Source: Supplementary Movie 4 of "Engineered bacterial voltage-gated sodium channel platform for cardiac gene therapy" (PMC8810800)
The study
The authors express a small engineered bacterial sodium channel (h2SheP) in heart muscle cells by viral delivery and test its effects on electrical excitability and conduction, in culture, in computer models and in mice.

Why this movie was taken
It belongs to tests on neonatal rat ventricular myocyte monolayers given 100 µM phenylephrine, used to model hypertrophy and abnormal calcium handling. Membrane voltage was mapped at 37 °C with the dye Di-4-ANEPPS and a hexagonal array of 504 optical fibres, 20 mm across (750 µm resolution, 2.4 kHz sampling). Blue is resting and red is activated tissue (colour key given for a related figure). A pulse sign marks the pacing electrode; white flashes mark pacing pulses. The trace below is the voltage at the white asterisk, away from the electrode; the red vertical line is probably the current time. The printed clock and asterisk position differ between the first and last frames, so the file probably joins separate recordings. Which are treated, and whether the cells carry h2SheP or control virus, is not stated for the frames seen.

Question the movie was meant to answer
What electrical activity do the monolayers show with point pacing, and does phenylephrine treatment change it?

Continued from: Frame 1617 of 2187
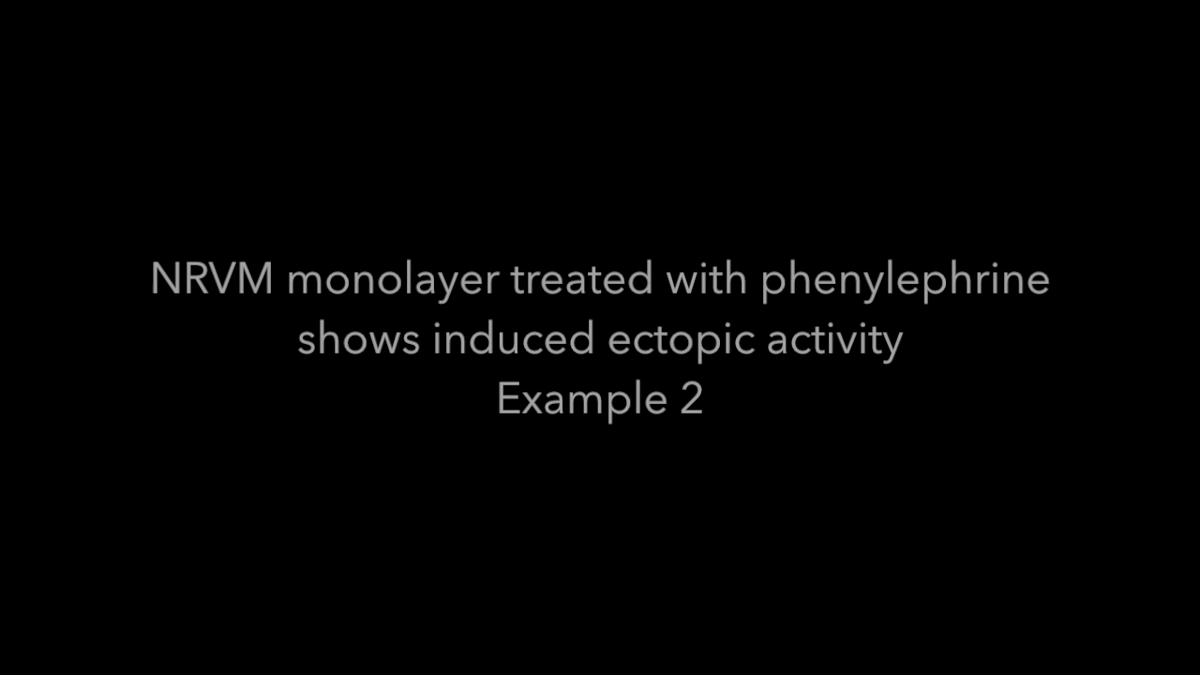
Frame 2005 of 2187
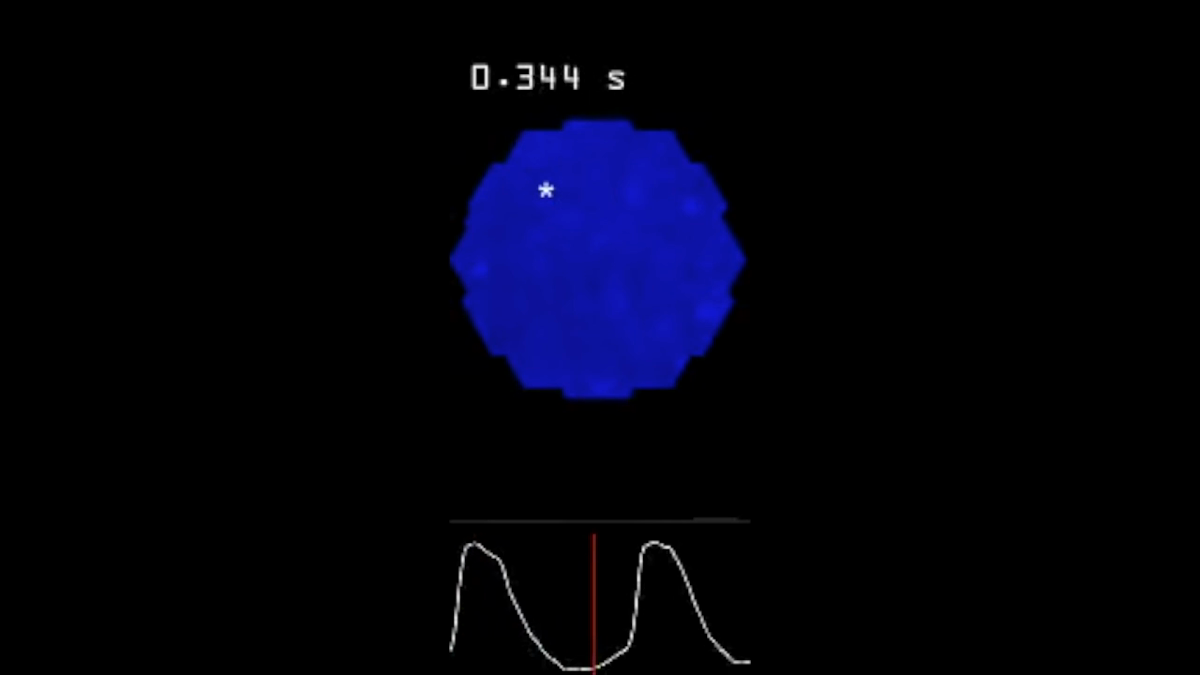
The second phenylephrine-treated myocyte sheet also begins firing on its own, and this time the onset is shown. A pulse at 3.67 s captures and one wave crosses at about 32 cm/s. Then, from a flat baseline, an unpaced wave enters at 4.23 s from the margin opposite the electrode, followed by a second at 4.55 s from a tiny patch on that margin. The pulse at 4.66 s lands on tissue that is still depolarized and starts nothing, as expected while sodium channels are refractory.

Upstrokes then come every 0.3 s or so. At 4.91 s a front from the far margin meets another on the electrode side, and after the 5.66 s pulse a wave from the near margin collides with one from a flank. That near-margin wave starts about 4 mm from the paced spot, so it may be ectopic; the same area fires unpaced at 5.995 s. The field rests almost fully between beats, so several sources are likelier than one circuit inside it, though waves from a margin could come from beyond.

After a card reading "30 s after", with no electrode mark, the sheet is still firing. Upstrokes reach the site near 0.13 and 0.41 s, and at 0.344 s the membrane is starting a climb through about a sixth of its amplitude. Exchanger current from leaked calcium could produce it, but pacemaker-like current is possible.

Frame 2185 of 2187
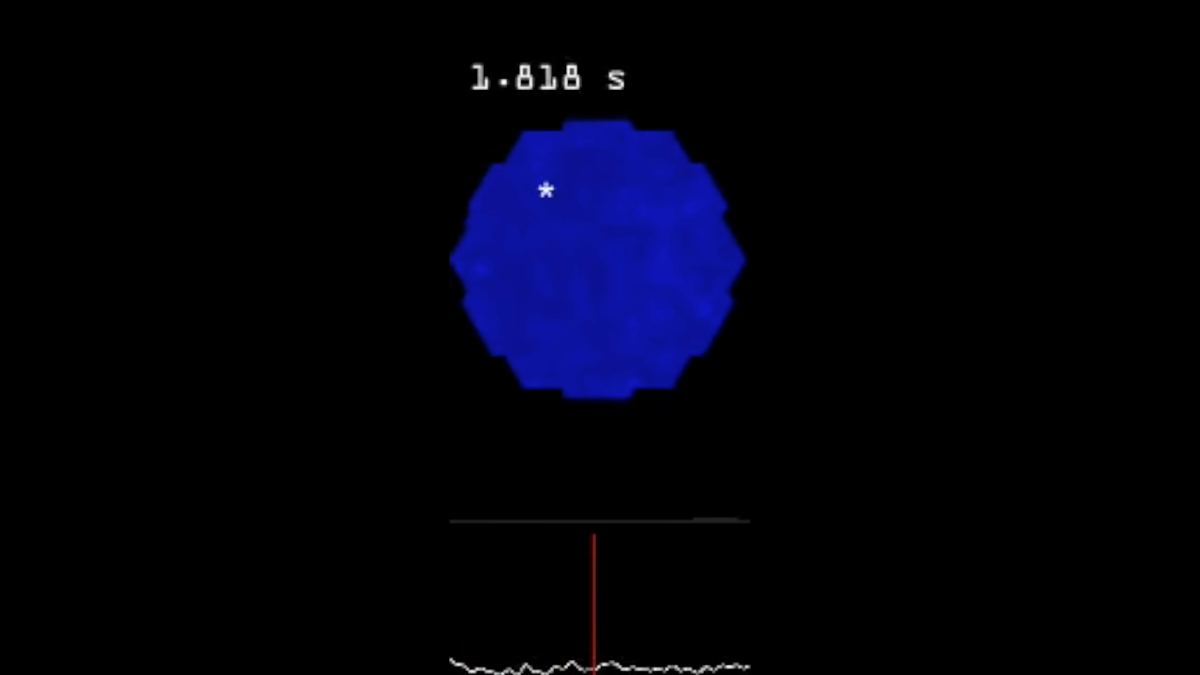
The second phenylephrine-treated myocyte sheet also stops driving itself, so the missing "transient" in its title does not mean the run lasts indefinitely. Unpaced upstrokes reach the recording site near 0.41, 0.73 and 1.16 s, with gaps of about 0.3 then 0.4 s, and none follows through about 2.05 s.

Each beat comes from a different place. At 0.410 s the wave enters from the margin opposite the earlier electrode position, at 0.737 s from the flank nearest the recording site, and at 1.130 s from a small patch on the far margin about 6 mm from the site. If the field has not moved, that patch lies where an extra beat began in the earlier recording. The sheet rests between beats, so a circuit inside the field is unlikely, but one beyond its edge remains possible.

The stop again looks like failing delayed afterdepolarizations. The ramp before 0.73 s leads into a beat, but the next one peaks near 1.02 s and sinks; the 1.16 s upstroke then rises from a flat baseline, fired by the wave from that patch. A smaller hump near 1.48 s leads nowhere. Both humps come about 0.3 s after an upstroke, as expected if each beat triggers calcium release and the load is waning. Contraction could contribute, and h2SheP's role is not shown.

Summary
Cardiac myocytes in a coupled sheet rest until stimulated; sodium current then probably relays depolarization through gap junctions, and calcium and potassium currents shape plateau and recovery. The control sheet, labelled as without phenylephrine, fired one wave per 1 Hz pulse at about 22 cm/s and rested between (5.315–7.150 s on its clock). The first phenylephrine-treated sheet also captured pulses, at about 25 cm/s, with longer action potentials (about 140 versus 80–90 ms at half height). From 6.27 s it added unpaced beats, the first travelling from the far margin back toward the electrode, and reached one every 0.3 s by 8.6 s.

After a card reading "20s after", it was still firing without pacing, every 0.35–0.45 s. Its last upstroke reached the recording site near 5.72 s, a weak depolarization failed near 6.13 s, and it rested until 6.716 s. The second treated sheet captured one pulse, fired on its own from 4.23 s, ignored a pulse that met depolarized tissue at 4.66 s, and was still firing after a "30 s after" card. There it last fired near 1.16 s and stayed quiet to about 2.05 s. Calcium-driven triggered activity fits best, but calcium was not measured.

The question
With point pacing, the control sheet shows orderly one-to-one waves (frames 241–477). Both treated examples first follow a pulse, then fire between pulses: the first follows pacing (685–809), adds beats (1053), speeds up (1157), continues without a pacing mark (1225–1361) and stops (1469); the second repeats onset, rapid firing and stopping (1625–2185).

Phenylephrine is therefore associated with ectopic activity that eventually stops. The movie itself compares one control sheet with two treated ones, but the paper's supplement reports increased arrhythmia incidence and action potential duration, without a change in conduction velocity, across 24–46 monolayers per group. It also reports that h2SheP did not significantly lower the incidence of triggered activity; h2SheP status is not shown here. Almost complete rest between the beats disfavours re-entry within the field. In the same study's rapid-pacing movie, where re-entry was induced, waves return into recovering tissue while other parts stay depolarized. A circuit partly beyond the edge remains possible for waves that enter from a margin.

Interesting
1. Small depolarizations fail before firing stops in both examples, near 6.13 s in the first and 1.02 and 1.48 s in the second. They may be delayed afterdepolarizations as calcium load wanes; calcium waves are known to cause these through exchanger current [PMC8409902]. I am moderately confident; contraction could mimic them. Simultaneous voltage and calcium imaging with blebbistatin, then blocking store release or the sodium–calcium exchanger, would test this.

2. Ectopic beats change origin from one to the next: far margin, then a patch ringed by resting cells at 7.060 s, then a flank in the first treated sheet; far margin, near margin and flank in the second, sometimes two at once with colliding fronts. Several areas are probably near threshold. Confidence is high for the shift and the interior patch, low for whether margin origins lie inside the field. Wider continuous mapping would test it.

3. Unpaced waves slow in the first treated sheet, from about 25 cm/s when paced to 15–17 cm/s at the fastest rate, and 9–11 cm/s after ramps in the later recording, then faster in tissue that had not ramped. Residual depolarization and short recovery may inactivate sodium channels. Confidence is moderate for the slowing, low for the cause; coupling or alignment could contribute, and the second sheet slows less. Premature stimuli at controlled resting potentials, with and without h2SheP, would test it.

